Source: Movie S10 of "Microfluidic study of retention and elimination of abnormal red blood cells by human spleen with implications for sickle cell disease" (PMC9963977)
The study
The authors build an oxygen-controlled spleen-on-a-chip. One module has narrow slits; the other, the M-Chip, has macrophages cultured on the floor of a blood channel, with a gas channel above to set the oxygen level. They use it to study how red blood cells (RBCs) from healthy donors and from patients with homozygous sickle cell disease (SS RBCs) are retained and eliminated.

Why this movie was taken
It belongs to the M-Chip series on phagocytosis, which compares SS RBCs with and without oxygen, and heated healthy RBCs. Here SS RBCs classed as non-sickled (no visible polymerised haemoglobin) are with THP-1 macrophages (human monocytic line) under hypoxia; the paper gives 2% oxygen for its hypoxic condition in the slit module. Single greyscale panel; no fluorescent marker is mentioned for this movie. Playback is 64× real speed; no clock or scale bar is visible in the frames checked, and the frame interval is not given.

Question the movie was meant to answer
How do a macrophage and a non-sickled SS RBC interact under low oxygen, and do the shape and position of each change over time?

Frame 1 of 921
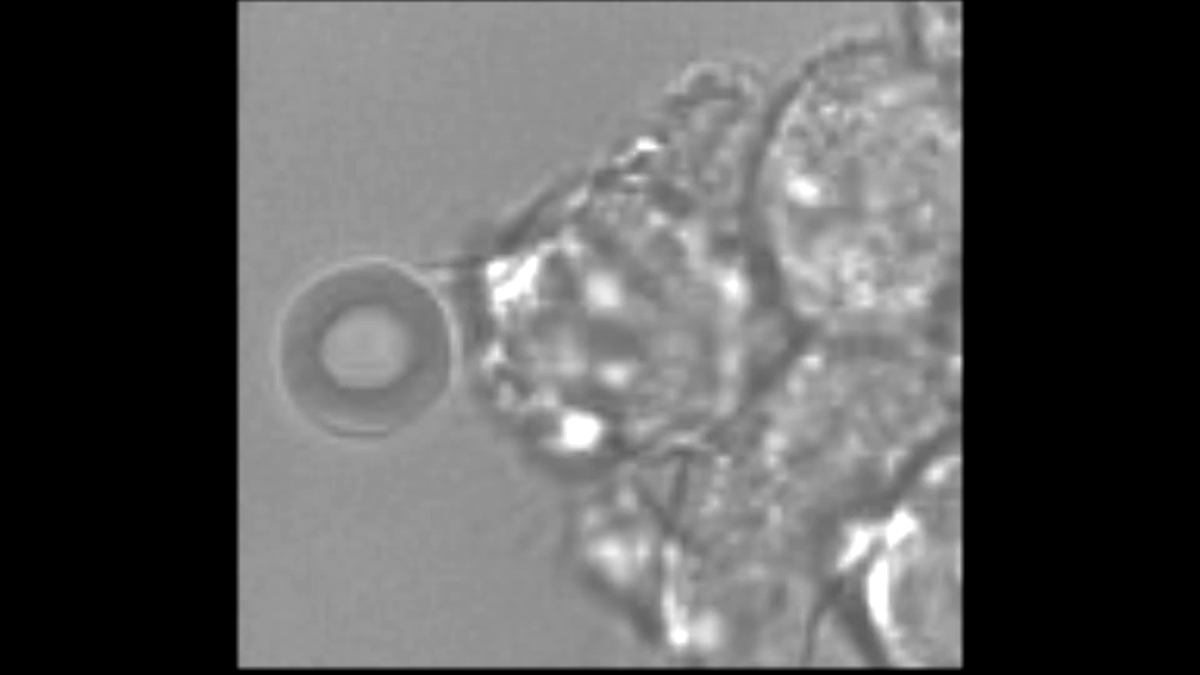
In the spleen's red pulp, macrophages test passing red cells and remove the abnormal ones. In general they recognise exposed phosphatidylserine or bound antibody and complement, weighed against the "don't eat me" signal of CD47, and then push actin-driven membrane around the target. Here THP-1 macrophages stand in for them, facing an SS red cell under hypoxia. Deoxygenated haemoglobin S can polymerise into stiff fibres that distort the cell, but cells low in total haemoglobin or rich in fetal haemoglobin may resist. The experiment asks whether a red cell without visible polymer is still held, deformed or engulfed.

At the start, the red cell is intact and outside the macrophage: its outline is smooth and round, and its pale centre suggests a biconcave disc with no spikes or elongation from sickling. The nearest macrophage, packed with granules and vesicles, sits at the edge of a crowded cluster and tapers toward the red cell. A thin process, probably a filopodium or a membrane tether, reaches the red cell's near margin, while most of the facing membrane remains separated by a narrow gap. There is no phagocytic cup. The pair is therefore at or just before first attachment, and one frame cannot show whether the link bears force.

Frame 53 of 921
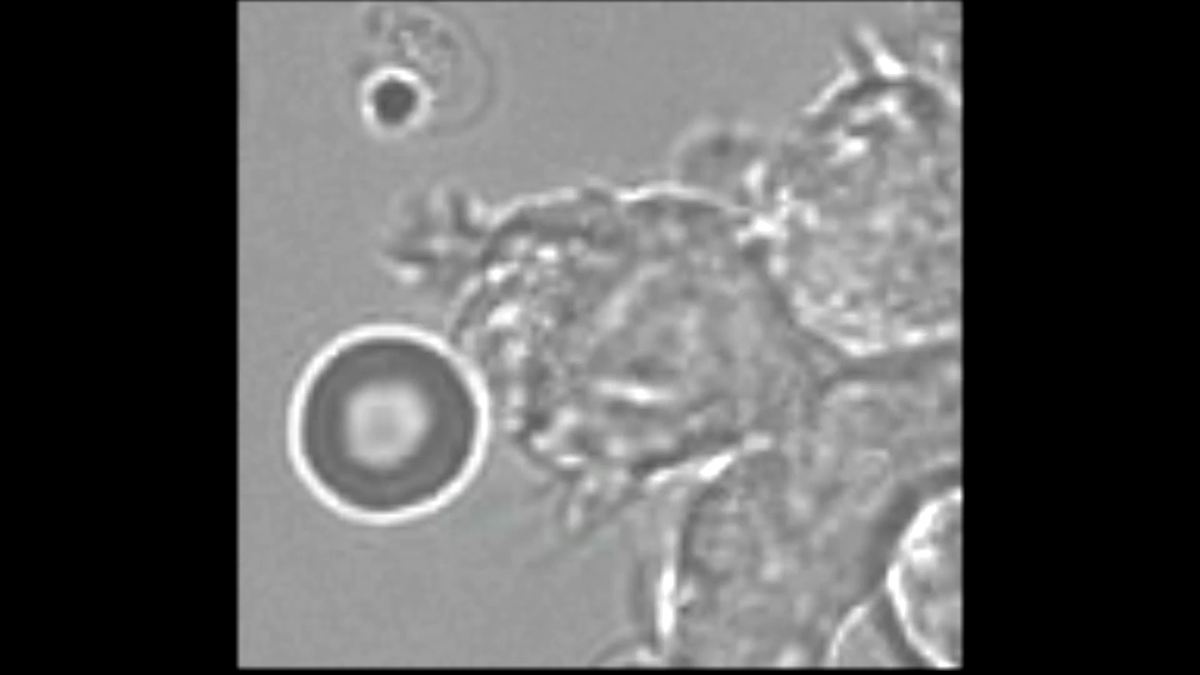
The macrophage replaces its thin link to the red cell with a broader membrane front. The process first stays connected to the red cell's margin while a second, sheet-like protrusion extends past it into open medium. The thin link then fades from view, the sheet draws back into a ruffled tuft, and the tapered front becomes rounded and advances until its edge meets the red cell. Branched actin growth and retraction probably drive this probing. The link may have detached, been reeled in or left the focal plane.

The red cell slips along the macrophage's edge by roughly half its diameter, more than its neighbours shift, but stays close, so it is loosely held at most. Its round outline and pale centre persist, with no sign of sickling; the brighter rim and smaller centre fit a focus change. Contact has become closer, but no cup surrounds the red cell, so engulfment has not visibly begun.

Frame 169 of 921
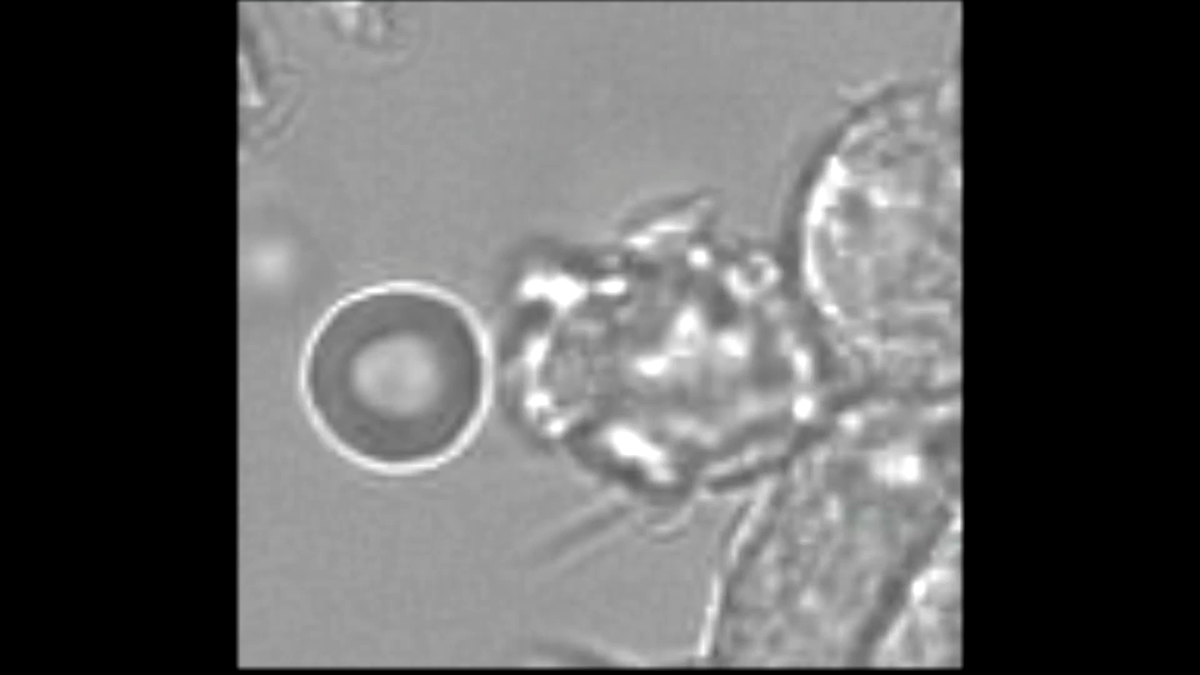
The macrophage sweeps membrane over the red cell twice, then contracts without engulfing it. Its front first thickens and reaches over or under the red cell's near margin, so that dark folds cross the disc and distort its pale centre. Meanwhile the red cell shifts along the front by about a fifth of its diameter, so the protrusion probably pushed or tugged it. These folds clear as a small round bulge, perhaps a bleb, swells on the front. While the bulge subsides, a thin sheet spreads along the red cell's margin as a bright ridge, dents the pale centre again and draws back to the contact within a few frames.

More slowly, the macrophage pulls in its front, narrows and rounds up, while thin fibres persist along its lower flank. Actomyosin contraction with reduced spreading would explain this; the stronger contrast of its granules fits a thicker cell, though focus may contribute.

The red cell does not follow the retreating front and is left round, biconcave and unsickled beside a narrow gap. Any adhesion is therefore too weak, or too compliant, to drag it, and neither attempt became a stable cup.

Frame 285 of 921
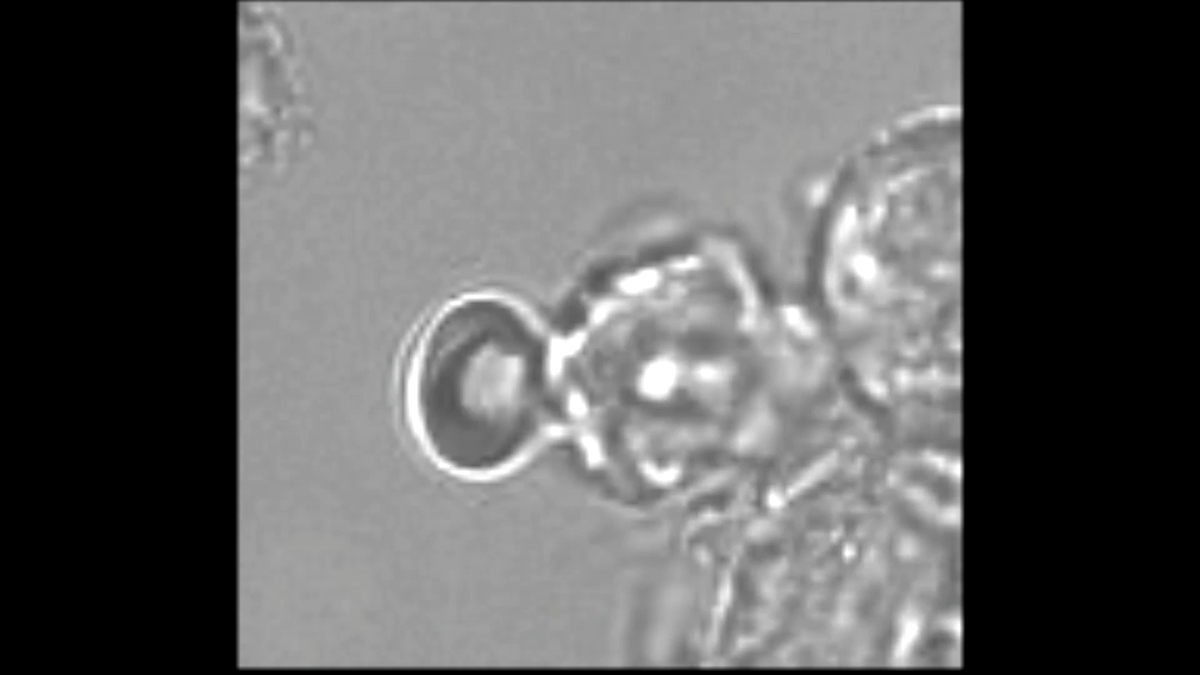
The macrophage now grips the red cell and pulls it in, the first clear sign of a load-bearing attachment. After a spell with a gap and little change, the red cell drifts up to the narrowing front and touches it. As the red cell slips back by about a tenth of its diameter, thin strands stay stretched across the widening gap, so some adhesion already holds. The strands then condense into a tapered tip that draws the red cell's margin to a slight point. In a fast step that follows, the red cell moves about a third of its diameter toward the macrophage, and its outline narrows and becomes pointed at the contact. The doubled far rim suggests that the disc also tilts or folds. Receptor-bound membrane coupled to actomyosin probably supplies the pull.

The point contact then broadens, with the red cell's margin flared onto the macrophage at two places. The red cell bends smoothly, without spikes or fibres, which fits fluid, unpolymerised haemoglobin beneath a compliant membrane. Most of the red cell remains outside, so this is capture and traction, perhaps the base of a cup, but not yet visible engulfment.

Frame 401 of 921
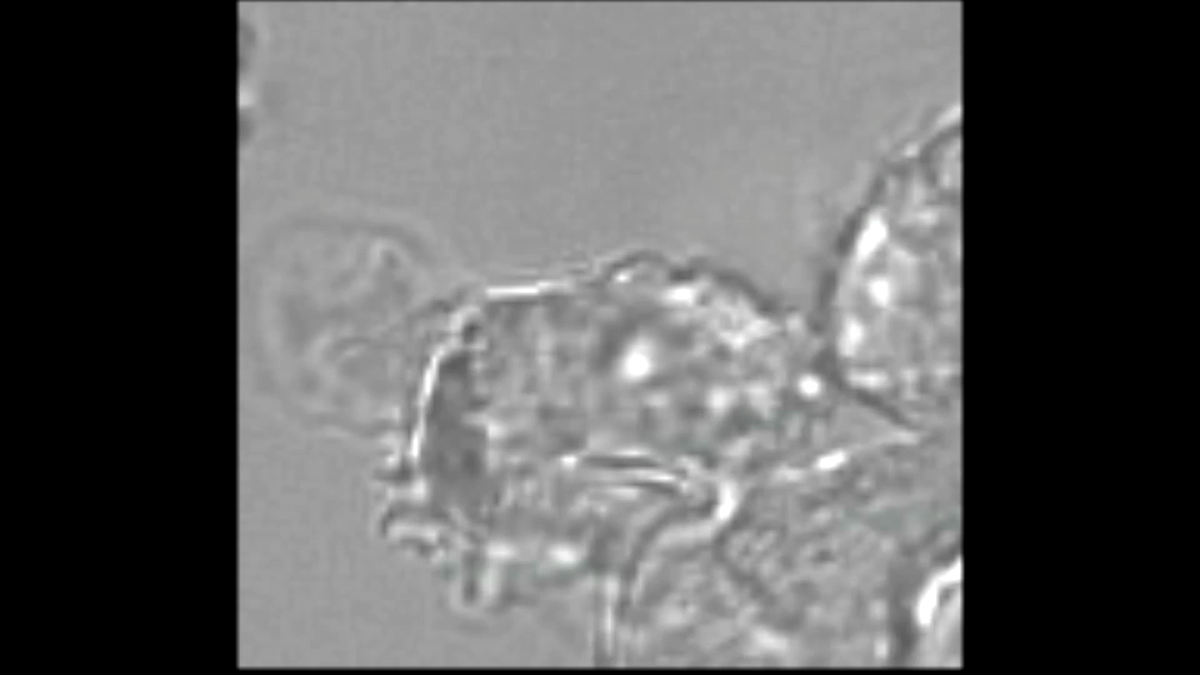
The macrophage now engulfs the red cell, squeezing its contents inward through a narrow neck while membrane closes over its far side. The red cell first folds into a crescent open toward the macrophage, then becomes a ball joined to the macrophage by a curved neck. The ball is about a third narrower than the original disc and has no pale centre, so the red cell rounds up while most of it is still outside; membrane drawn into the neck may leave too little for a disc. A clear, granule-poor lobe of macrophage, probably actin-rich, fills the gap as the ball tapers to a teardrop.

The last exposed part, at the far pole, then shrinks from a broad pale cap to a bead and vanishes, probably as the cup's lip closes. Meanwhile dark contents enter the neck and swell into a new lobe inside the macrophage, while the outer body loses about half its area. This flow argues against stiff polymer. In other macrophages, actin protrusions and myosin II constrict antibody-coated targets, myosin II chiefly during closure (PMC8585483). The two lobes merge into a flattened dark strip just inside the broadened front. Much haemoglobin probably remains, though this view cannot confirm that the phagosome has sealed.

The faint rounded sheet beyond the front may be a thin lamella or an out-of-focus cell.

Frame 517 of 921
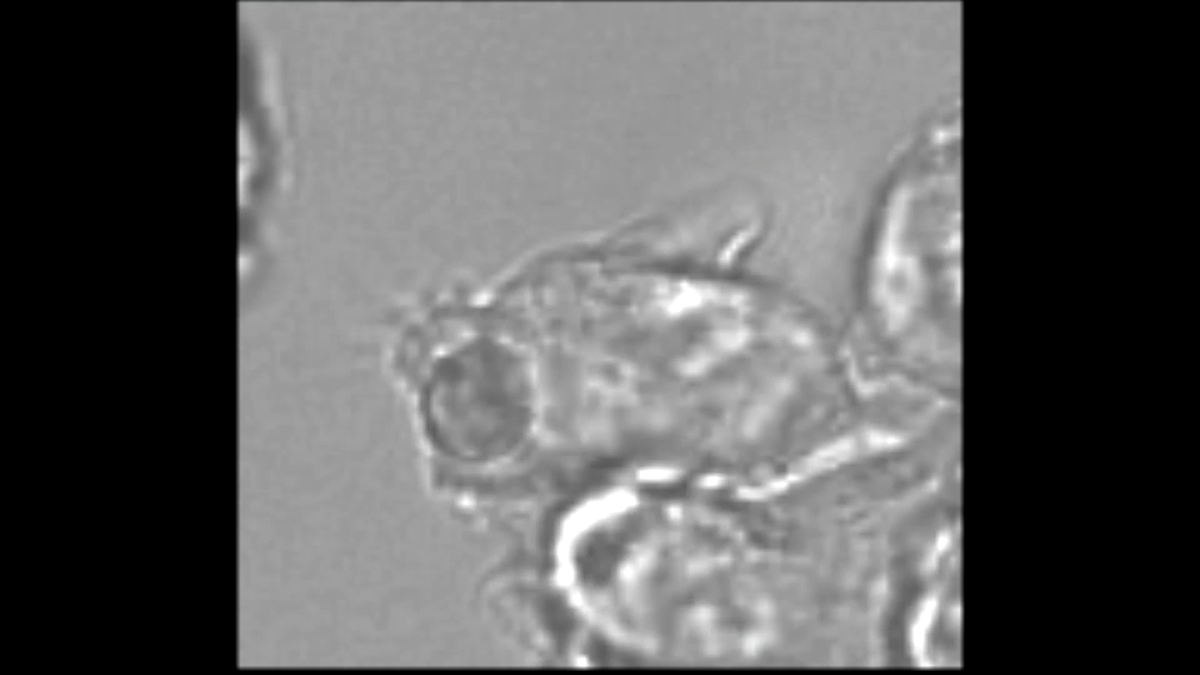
The macrophage has now enclosed the red cell, which relaxes from a squeezed strip into a nearly round body in what is probably a sealed phagosome. The strip first gains a crisp margin on all sides, then gradually widens to nearly twice its breadth while its long axis shortens by about a quarter. An edge-on disc turning face-on would widen without shortening, so rotation alone does not explain this. Loss of actin squeezing after cup closure probably lets it round up. It has no pale centre, and its width, about two-thirds that of the original disc, matches the ball it formed before it was enclosed. That fits a near-sphere that has not swollen, with surplus membrane lost, folded or crumpled.

It stays darker than the macrophage, so much haemoglobin remains and lysis is not evident, and it sits at the macrophage's front, not yet carried inward.

The faint sheet ahead shrinks back into a spiky tuft on this macrophage, favouring a lamella over a separate cell. The macrophage below rounds up against its flank. Late on, a new thin ruffle rises from the flank facing away from that neighbour, so the macrophage keeps exploring after its meal.

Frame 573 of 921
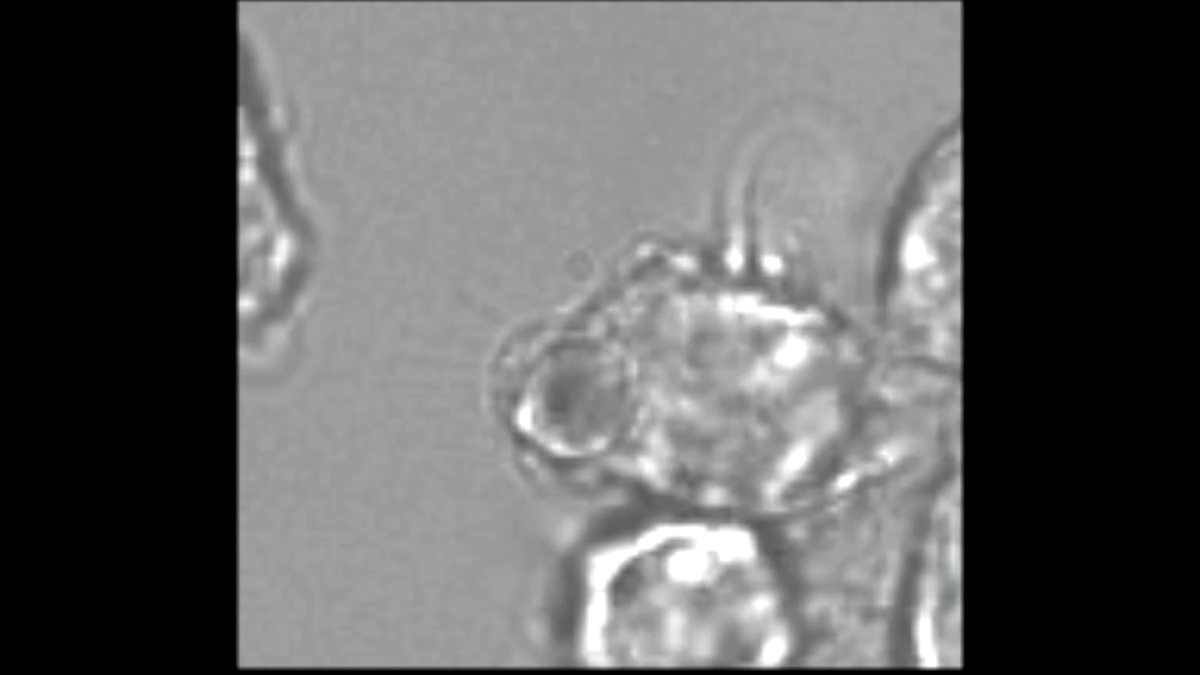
The macrophage contracts again, and this time the red cell travels with it. Its front withdraws by nearly one red-cell diameter, clearly more than its neighbours shift, and the cell becomes shorter and rounder. The red cell moves by almost the same distance, whereas earlier it was left behind, which supports enclosure. It still lies just behind the front, so there is no clear transport inward. Fine straight fibres ahead of the front are probably retraction fibres, left where membrane stays anchored as actomyosin pulls the cell in.

The red cell keeps roughly its size and round outline, but its uniform darkness gives way to a darker centre within a paler periphery. Early digestion or haemoglobin redistribution could do this, but the thickening macrophage may equally have shifted its focus, so lysis is not established.

On the opposite flank, the earlier ruffle folds down; a small bulge follows, then a tall, thin, arched sheet, so actin-driven probing continues while the body contracts.

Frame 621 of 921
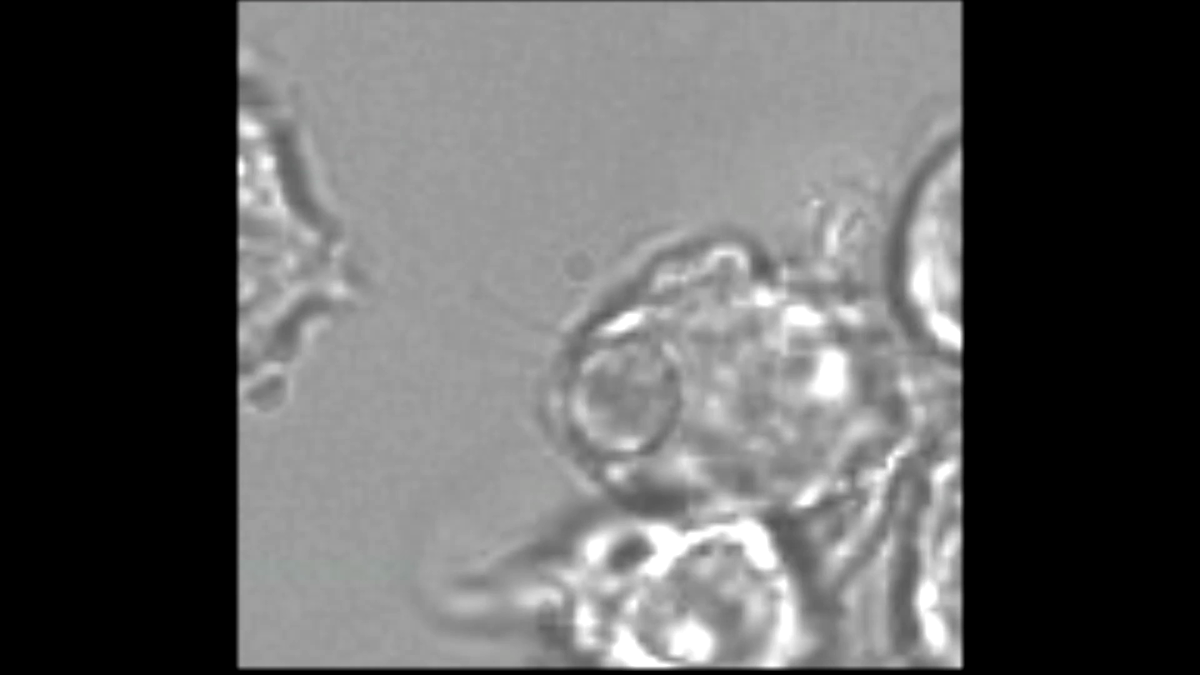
The macrophage now carries its meal back toward the cluster as one unit. Its front withdraws by about half a red-cell diameter, and its body, the bright vesicle deep inside it and the red cell all shift the same way. The red cell stays just behind the front, so it rides along with the whole cell rather than being transported inward. A few retraction fibres still mark where the membrane was anchored.

The red cell stays round and similar in size, and the dark centre noted earlier fades until its interior is about as dark as when it was first enclosed, still darker than the macrophage's cytoplasm. The extra darkness was therefore transient and more likely focus or thickness than a change in haemoglobin, so digestion remains unproven.

The tall sheet narrows to a spike and bends over until its tip meets the edge of the neighbouring macrophage, at least in projection. It then shortens and crumples into a tuft, while a smooth lobe swells beside it, so any contact was brief. The macrophage below extends a long process and a fold enclosing a dark space, perhaps a forming vacuole, so probing is not limited to the fed cell.

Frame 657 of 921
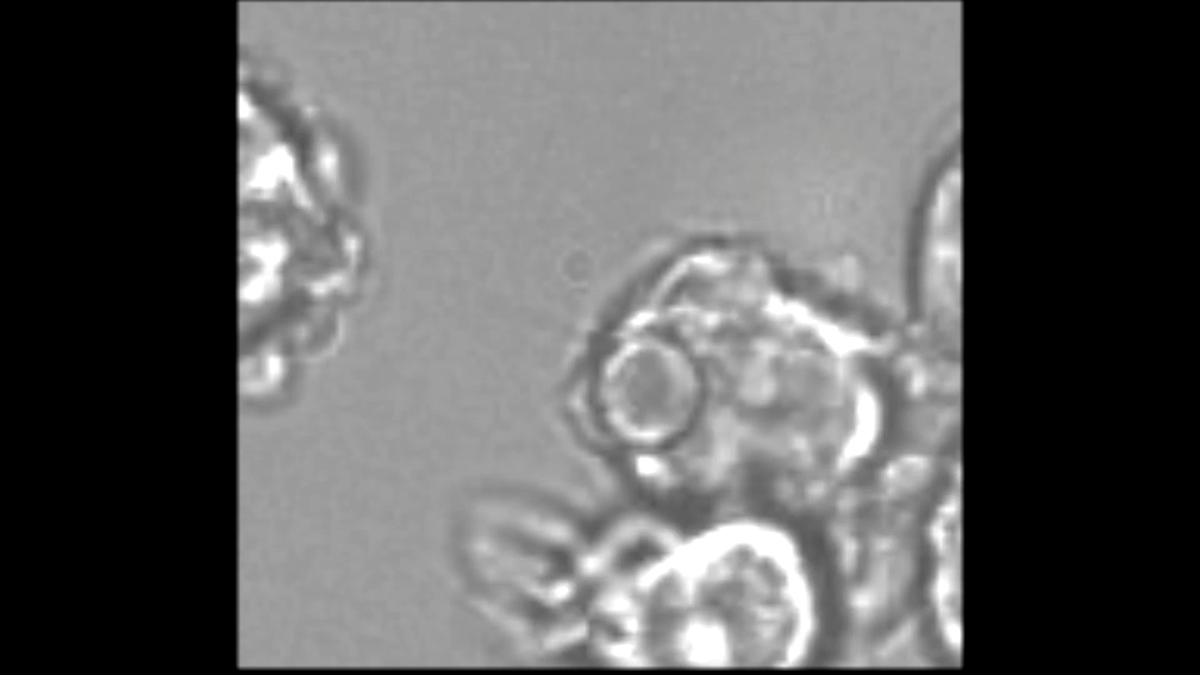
The macrophage rounds up around its meal and largely stops probing. Its rear margin smooths into a bright curved edge where the deep bright vesicle had lain, and its ruffled tuft shrinks to a small bump. Its front and red cell move inward together by about a quarter of a red-cell diameter while its rear hardly advances, so the cell shortens by nearly a tenth. The neighbour above draws away over the same interval but the isolated macrophage across the gap does not move with it, so drift of the whole field is unlikely. Cortical actomyosin tension probably now outweighs protrusion.

The red cell stays round, similar in size and just behind the front. Its margin fades and sharpens repeatedly, and a darker centre returns within a paler ring. This looks like focus change; digestion remains unshown.

The macrophage below retracts its long process, then sends out finger-like folds that form a ribbed fan, while keeping its dark-centred loop. The isolated macrophage replaces its spiky tip with rounded lobes, either ruffles or blebs.

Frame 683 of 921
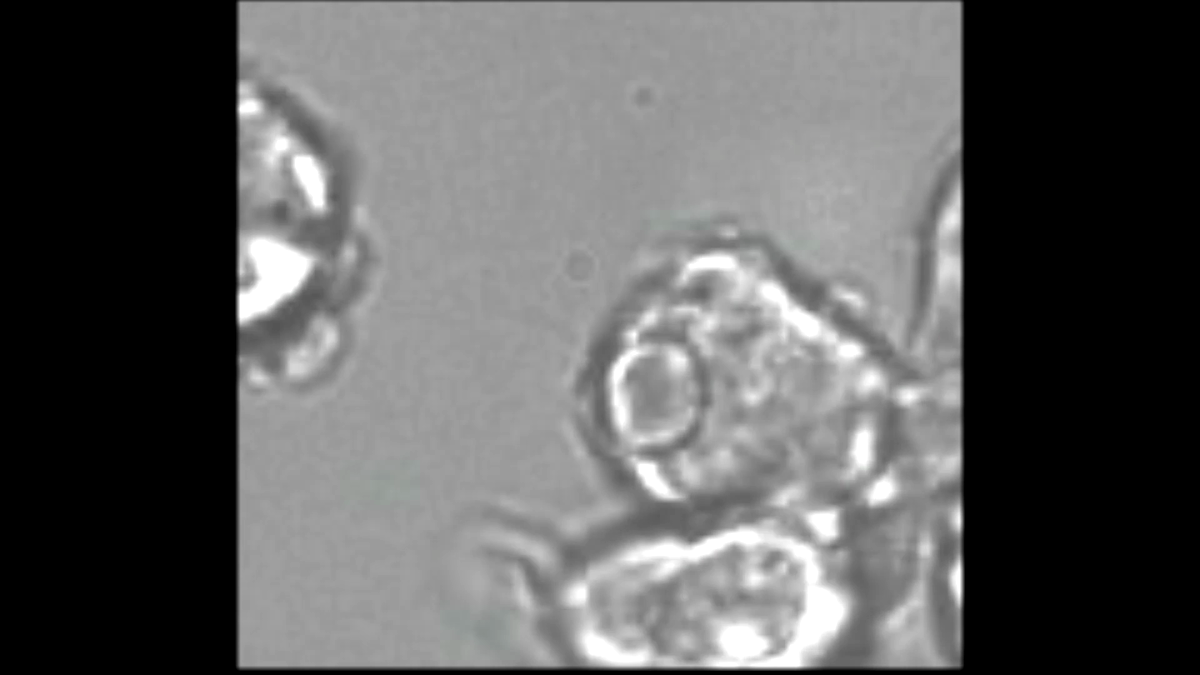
The fed macrophage keeps its meal just behind a smooth, rounded front, with no clear transport inward. The thin membrane fold outside the red cell flattens against the macrophage's front, which fits continued cortical tension with little protrusion. The red cell keeps a crisp margin but becomes slightly oval, narrowing by about a tenth across the front-to-rear direction with little change in length. Cortical or cytoplasmic pressure may be squeezing the phagosome, but a small tilt could look the same. The red cell's interior stays grey within a brighter rim, so digestion remains unshown.

The macrophage below changes most. Its dark-centred loop flattens and merges with granular cytoplasm, so it was more likely a transient fold than the forming vacuole suggested earlier. Its ribbed fan thins to a faint, drawn-in sheet while its body broadens along the fed cell's flank, probably as cytoplasm flows into the former protrusion. The isolated macrophage replaces its lobes again, ending with a smooth bulge lower down, probably a bleb.

